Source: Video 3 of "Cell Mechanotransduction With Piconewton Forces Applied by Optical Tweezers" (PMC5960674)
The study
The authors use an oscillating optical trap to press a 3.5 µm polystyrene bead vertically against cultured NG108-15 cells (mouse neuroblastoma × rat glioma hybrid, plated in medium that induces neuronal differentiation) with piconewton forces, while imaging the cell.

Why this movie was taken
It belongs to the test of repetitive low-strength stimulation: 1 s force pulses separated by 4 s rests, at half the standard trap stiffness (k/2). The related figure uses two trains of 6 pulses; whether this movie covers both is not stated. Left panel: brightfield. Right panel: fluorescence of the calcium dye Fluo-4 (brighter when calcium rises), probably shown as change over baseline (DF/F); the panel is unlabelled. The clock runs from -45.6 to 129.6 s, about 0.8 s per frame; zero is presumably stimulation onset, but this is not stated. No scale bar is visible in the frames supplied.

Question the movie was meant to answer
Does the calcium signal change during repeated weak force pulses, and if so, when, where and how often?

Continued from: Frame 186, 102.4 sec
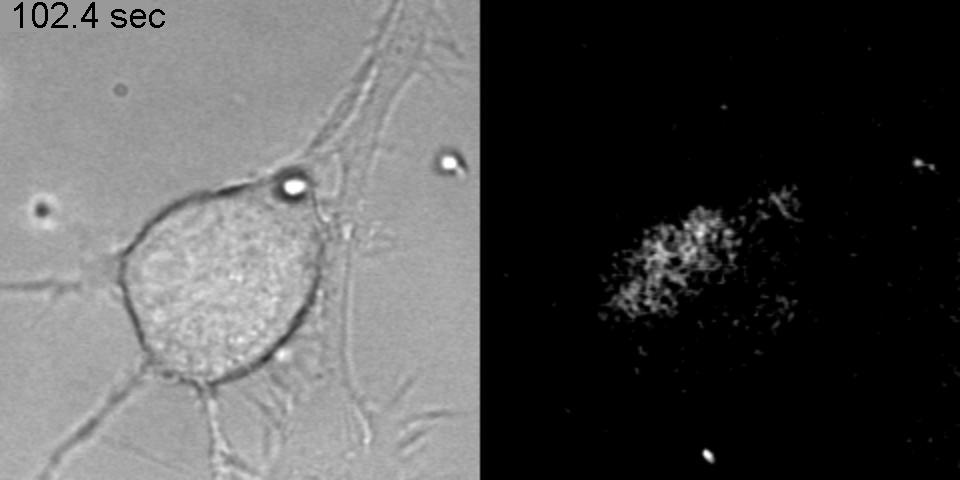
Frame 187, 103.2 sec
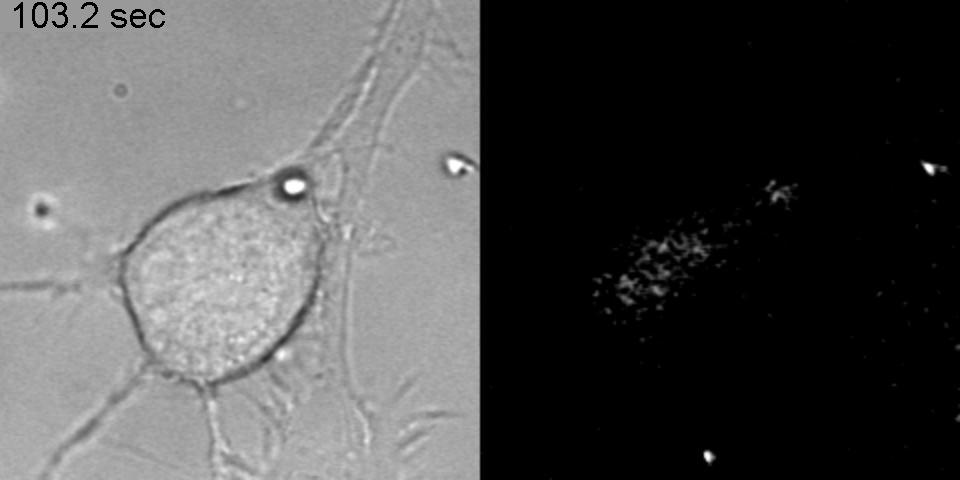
The cell clears its third calcium load without firing again. By 103.2 s, about 1.6 s after the brightest frame, Fluo-4 is down to sparse speckle, and the right and lower soma are nearly dark. The first two transients took about 2.4 s to reach this stage. The difference need not mean faster pumping, because a smaller load would fall below the display threshold sooner. Signal again lingers in the upper-left oval, now for the third time, so slow clearance there is a stable property of this cell and fits a nucleus, though this remains unproven.

A compact Fluo-4 cluster at the bead fades less than the soma and is now separated from it by a darker gap. Calcium may be entering or lingering under the bead. The bead looks unchanged from 102.4 s, and similar bright-centred frames at 100.0 and 100.8 s lacked the cluster, so gross refocusing explains it poorly; slight bead movement could still produce it.

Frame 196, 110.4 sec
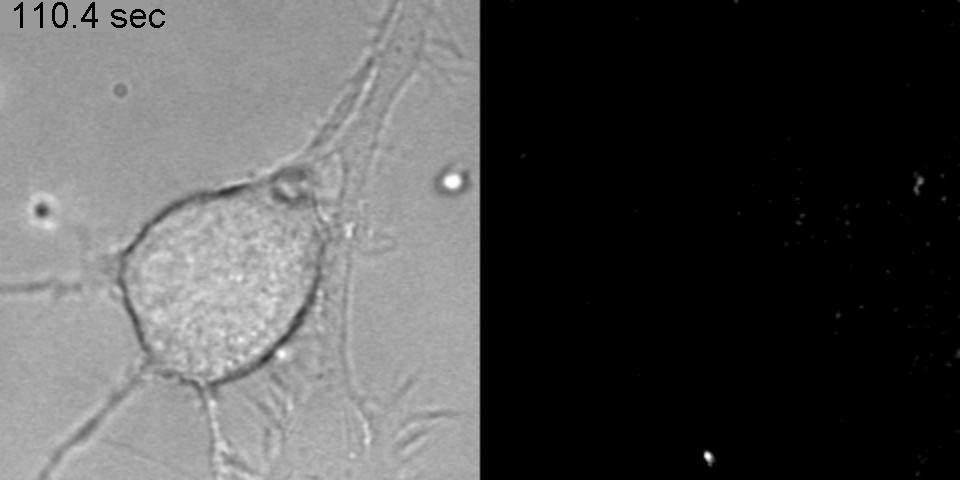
The cell finishes clearing its third calcium load and does not fire again as the bead begins to cycle. Fluo-4 in the upper-left soma is down to a few specks by 104.8 s and is gone by 105.6 s. The bead ends its long bright-centred hold at about 104.8 s, is a dark patch at 105.6 and 106.4 s, jumps to bright-centred at 107.2 and 108.0 s, and is dark again from 108.8 to 110.4 s. This repeats the end of the hold before zero followed by the first abrupt excursion, so a second train has probably started at about 107 s.

This first excursion evokes no Fluo-4 rise in the soma, whereas the first excursion of the first train came with the largest discharge. The cell fired only about 5 s earlier, during the hold, so inactivated channels or calcium-activated potassium current may still have held it below threshold; failure of a weak push by chance is equally possible.

The Fluo-4 cluster at the bead vanishes by 104.8 s and is absent at 108.0 s, when the bead looks as it did at 103.2 s. This favours lingering local calcium over a purely optical effect, although its loss coincides with the bead's shift. The faint specks at 110.4 s are within flicker.

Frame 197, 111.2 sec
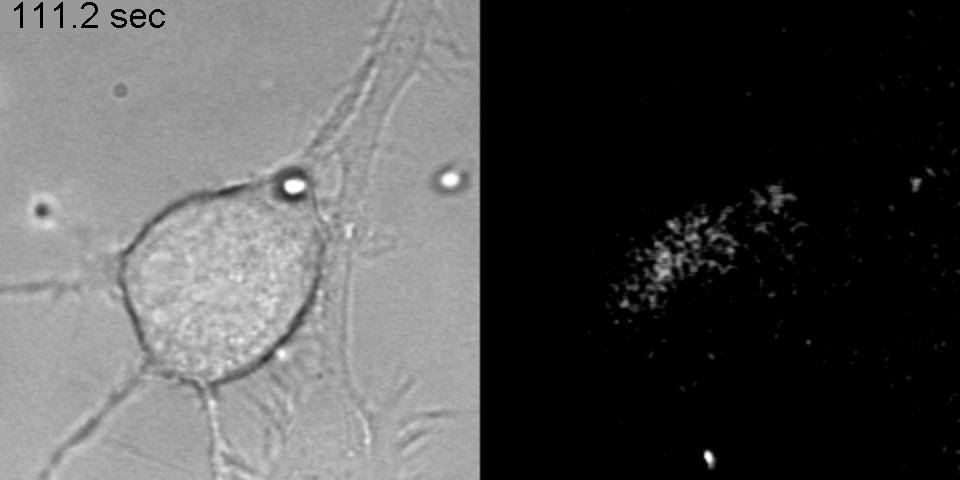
The cell discharges calcium a fourth time, about 9.6 s after the third, but weakly. From resting flicker at 110.4 s, Fluo-4 rises within one frame in the upper-left oval and at the bead, leaving the lower soma essentially dark. The spot on the process below the soma brightens by about half in the same frame, its highest value since it appeared, so the neurite may be weakly recruited. The third transient took about 1.6 s to shrink to a similar pattern, so this is probably a smaller event rather than the tail of a missed large one. Weaker depolarisation, fewer available channels or bleaching could explain that.

The bead was dark from 108.8 to 110.4 s and is now bright-centred, about 4 s after it first became so at 107.2 s. This is the second excursion of the train, and the discharge appears in its first frame, as at zero. That ties firing to the abrupt shift, although the direction of force remains unproven and the excursion before it evoked nothing, so firing is intermittent.

The oval dominates even this fresh rise, so slow clearance alone may not explain its signal. The cluster at the bead could be local entry or refocusing.

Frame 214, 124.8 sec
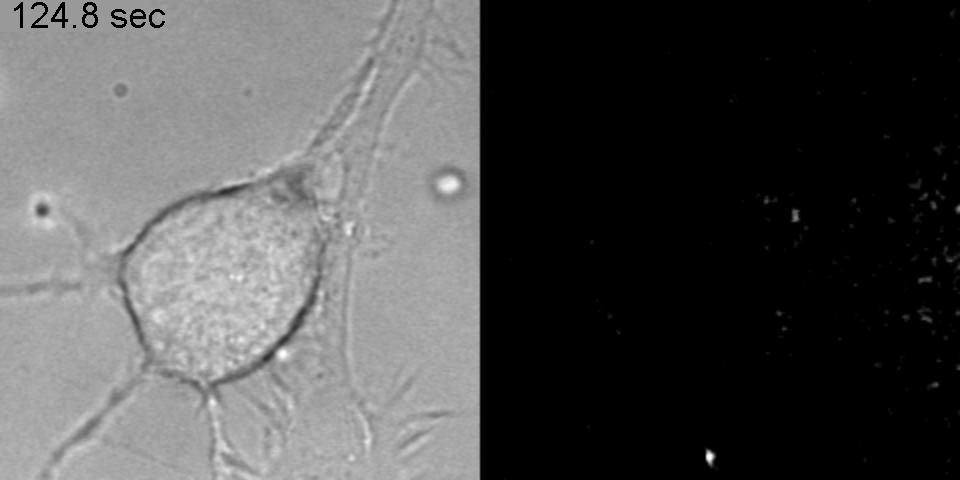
The cell clears its weak fourth calcium load and returns to rest, with no further transient while the bead keeps cycling. The upper-left oval and the bead region are dark by about 112.8 s, within 1.6 s, whereas the larger first two transients still left speckle after 2.4 s. A smaller load would drop below the display threshold sooner, so this does not imply faster pumping.

The bead makes three more abrupt excursions in this stretch, bright-centred at 114.4 to 115.2, 118.4 to 119.2 and 122.4 to 123.2 s, with a dark or faintly ringed patch between. None evokes a rise in the soma, so three successive probable pushes failed. Renewed channel inactivation, calcium-activated potassium current or a softened cortex could explain the silence.

A few faint Fluo-4 specks lie at the bead at 119.2 s, but not at 115.2 or 122.4 s, when the bead looks the same. Refocusing therefore does not reliably produce a cluster at this stage, though the signal is now so close to the display threshold that little can be read from its absence. The few specks near the bead at 124.8 s appear alongside similar background noise, so they are not a clear response. The spot on the lower process persists independently of these excursions.

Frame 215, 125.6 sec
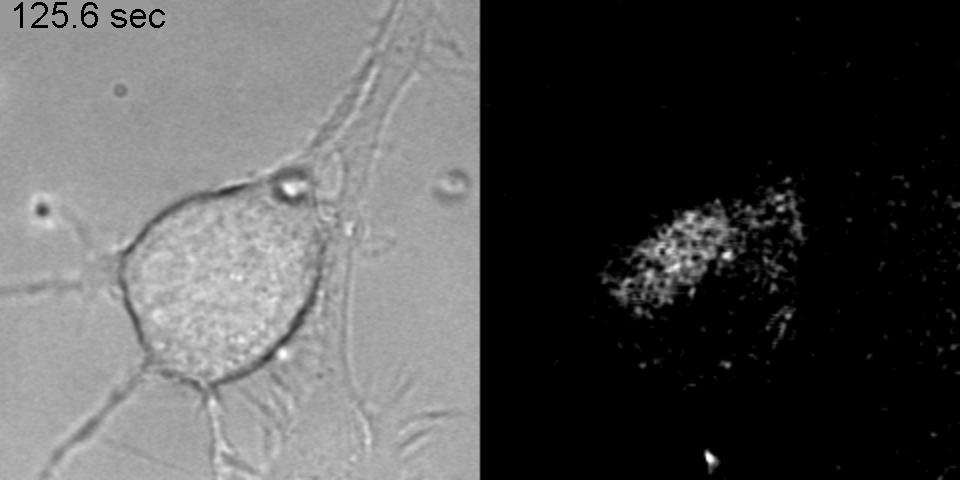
The cell discharges calcium a fifth time, 14.4 s after the fourth, so the quiet since then was not lasting adaptation. This weakens the idea that a softened cortex explained that silence. Within one frame Fluo-4 rises from near darkness to fill the upper-left oval, with thinner signal around the bead and along the soma's right side. The lower soma stays almost dark. The persistent spot on the lower process brightens by about 40%, to its highest value since it appeared, as it also peaked with the fourth discharge, so calcium there may rise slightly with the soma. The oval dominates a fresh rise once more, so its prominence may partly reflect local dye behaviour or thickness.

The bead is in transit from dark to bright-centred in this frame, so calcium rises at the start of an excursion, as at zero and 111.2 s. Counting the abrupt excursions from 107.2 s, this is the sixth of the train, and only the second and sixth have fired. Pushes therefore seem to trigger firing but only some succeed. Probably each push brings the membrane near threshold, and channel availability decides the outcome.

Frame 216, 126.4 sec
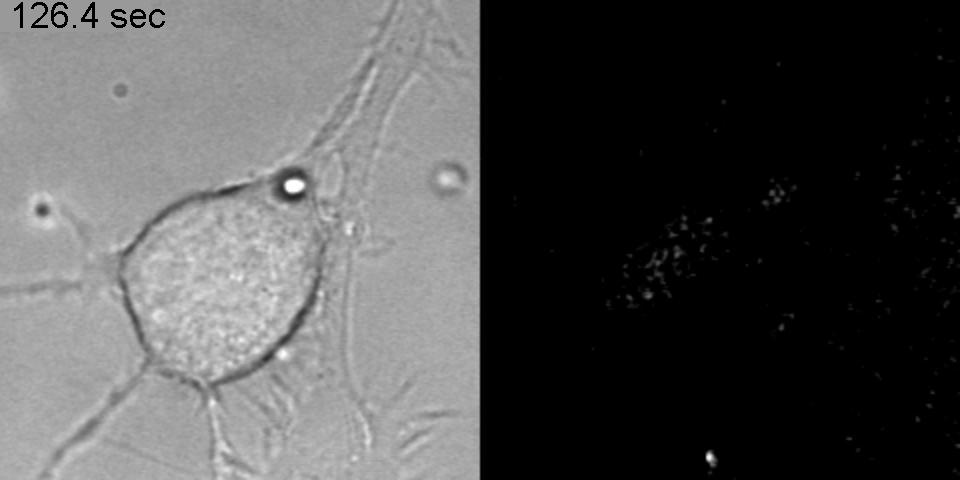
The cell is already clearing its fifth calcium load: within 0.8 s Fluo-4 falls from filling the upper-left oval to sparse specks there, and the soma's right side goes dark. This is faster than a smaller load alone would give. From a similar displayed brightness the first three discharges still kept about a fifth to a third of their signal in the oval after 0.8 s, whereas this one keeps less than a tenth. Stronger extrusion or a briefer influx could explain that, but so could bleaching, because a sunken baseline hides the tail of a decay below the display threshold.

A small Fluo-4 cluster remains at the bead, separated from the oval by a dark gap, as at 103.2 s. In this second train the clear clusters have come with discharges, and the silent bright-centred phases showed at most a few specks. That favours calcium lingering or entering under the bead, though slight bead movement remains possible.

The bead is now fully bright-centred, having been in transit at 125.6 s. Calcium therefore rose before the bead settled, linking firing to the movement itself or to the dark phase just before it.

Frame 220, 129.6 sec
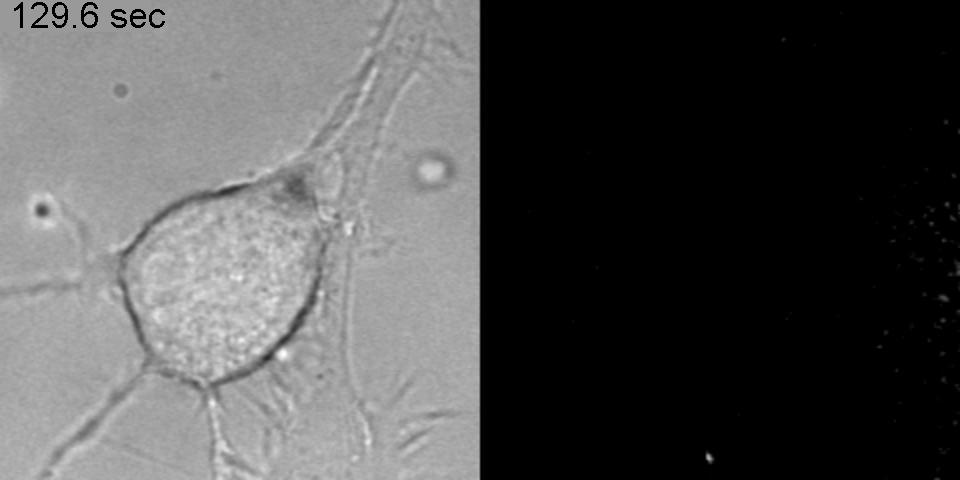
The cell finishes clearing its fifth calcium load and ends the movie at rest. Fluo-4 in the upper-left oval falls to background by 127.2 s, about 1.6 s after the peak, and stays there, so entry has stopped and pumps and buffers still cope.

The bead starts leaving its bright-centred position at 127.2 s and is a dark patch from 128.0 s to the end, without exciting the cell. The first and the last two discharges came with the opposite movement, so direction may matter, although refractory channels could also explain this silence. The Fluo-4 cluster at the bead disappears as the bead starts moving, as at 104.8 s, so local calcium there is not established; optics remain a live alternative.

Overall, the bead makes two sets of six abrupt excursions and the cell fires five brief discharges. Three begin with an excursion, the first of the first set and the second and sixth of the second. One falls just before the third excursion of the first set, and one comes during the steady hold before the second set. Weak pushes therefore seem to trigger firing intermittently, without build-up, probably limited by channel availability. One cell without channel blockers cannot establish the mechanism.

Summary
This NG108-15 cell keeps resting cytosolic calcium low, so brief entry through membrane channels can raise it quickly. Before zero, Fluo-4 showed only flicker and a few spots on thin processes. The bead then made six abrupt axial excursions from 0.0 s, about 4 s apart, rested for some 75 s, was moved and held again from about 97 s, and made six more from 107.2 s. The cell fired a soma-wide transient at about 0 s and another at 6.4 s, both reaching the lower neurite. Each fell to speckle within about 2.4 s, as expected if pumps and buffers removed a short influx. The last three excursions of that train evoked nothing, and the cell stayed quiet through the pause. Three weaker discharges followed: at 101.6 s, during the steady hold, and at 111.2 and 125.6 s, with the second and sixth excursions of the second train. The cell ended at rest. The near-simultaneous rises suggest that force-opened channels depolarised the cell and recruited voltage-gated calcium channels, with store release possible; differentiated NG108-15 cells can fire action potentials (PMC3502467). Recovery after rest fits reversible channel inactivation. The soma kept its outline, with no sign of damage or calcium build-up.

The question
Largely answered for timing, not for mechanism. The movie very probably covers both trains of six pulses. Five brief discharges occur, all while the bead was being moved, held or cycled, and none in the roughly 31 s before the bead first moved or the 75 s pause, which supports a link to stimulation. Three began with a bead excursion (0.0, 111.2 and 125.6 s), one came at 6.4 s just before the third excursion, and one (101.6 s) came during the hold before the second train. So at most four of twelve excursions can be paired with a discharge; with excursions only 4 s apart, some pairing could be chance. The first two filled the soma, strongest in its upper part, and reached the lower neurite; the later ones favoured the upper soma. Pulses are not marked and focus does not show which bead position presses, and the observed cycle of about 4 s is shorter than the 5 s described.

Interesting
1. An upper-left oval of the soma was the brightest part in every discharge and cleared last. It may be the nucleus, but no outline is visible there and nuclear calcium followed cytosolic calcium closely in hippocampal neurons (PMC1950097), so local dye or cell thickness is as likely. The pattern is quite certain, its identity is not. Test with a nuclear stain, a nucleus-targeted indicator and confocal imaging.

2. The later discharges were weaker and, in the lower neurite, raised only its persistent spot, slightly, at 111.2 and 125.6 s. Fewer available channels could limit spread, but the soma's resting signal also sank, so bleaching could shrink every later response and shorten its visible tail. Moderately sure of the difference, unsure of its cause. Test with faster ratiometric imaging, varied rests between trains, patch recording, and blockers of mechanosensitive and voltage-gated calcium channels.

3. A spot on the process below the soma recurred from about 83 s, before the bead moved, and persisted to the end. It lies slightly beside the swelling that was bright at -45.6 s, on a process that slowly changed shape, so movement in a ratio image probably contributes; its two highest values came with the fourth and fifth discharges, which hints at some real calcium. Low confidence. Test with a calcium-insensitive reference dye and calcium-free medium.

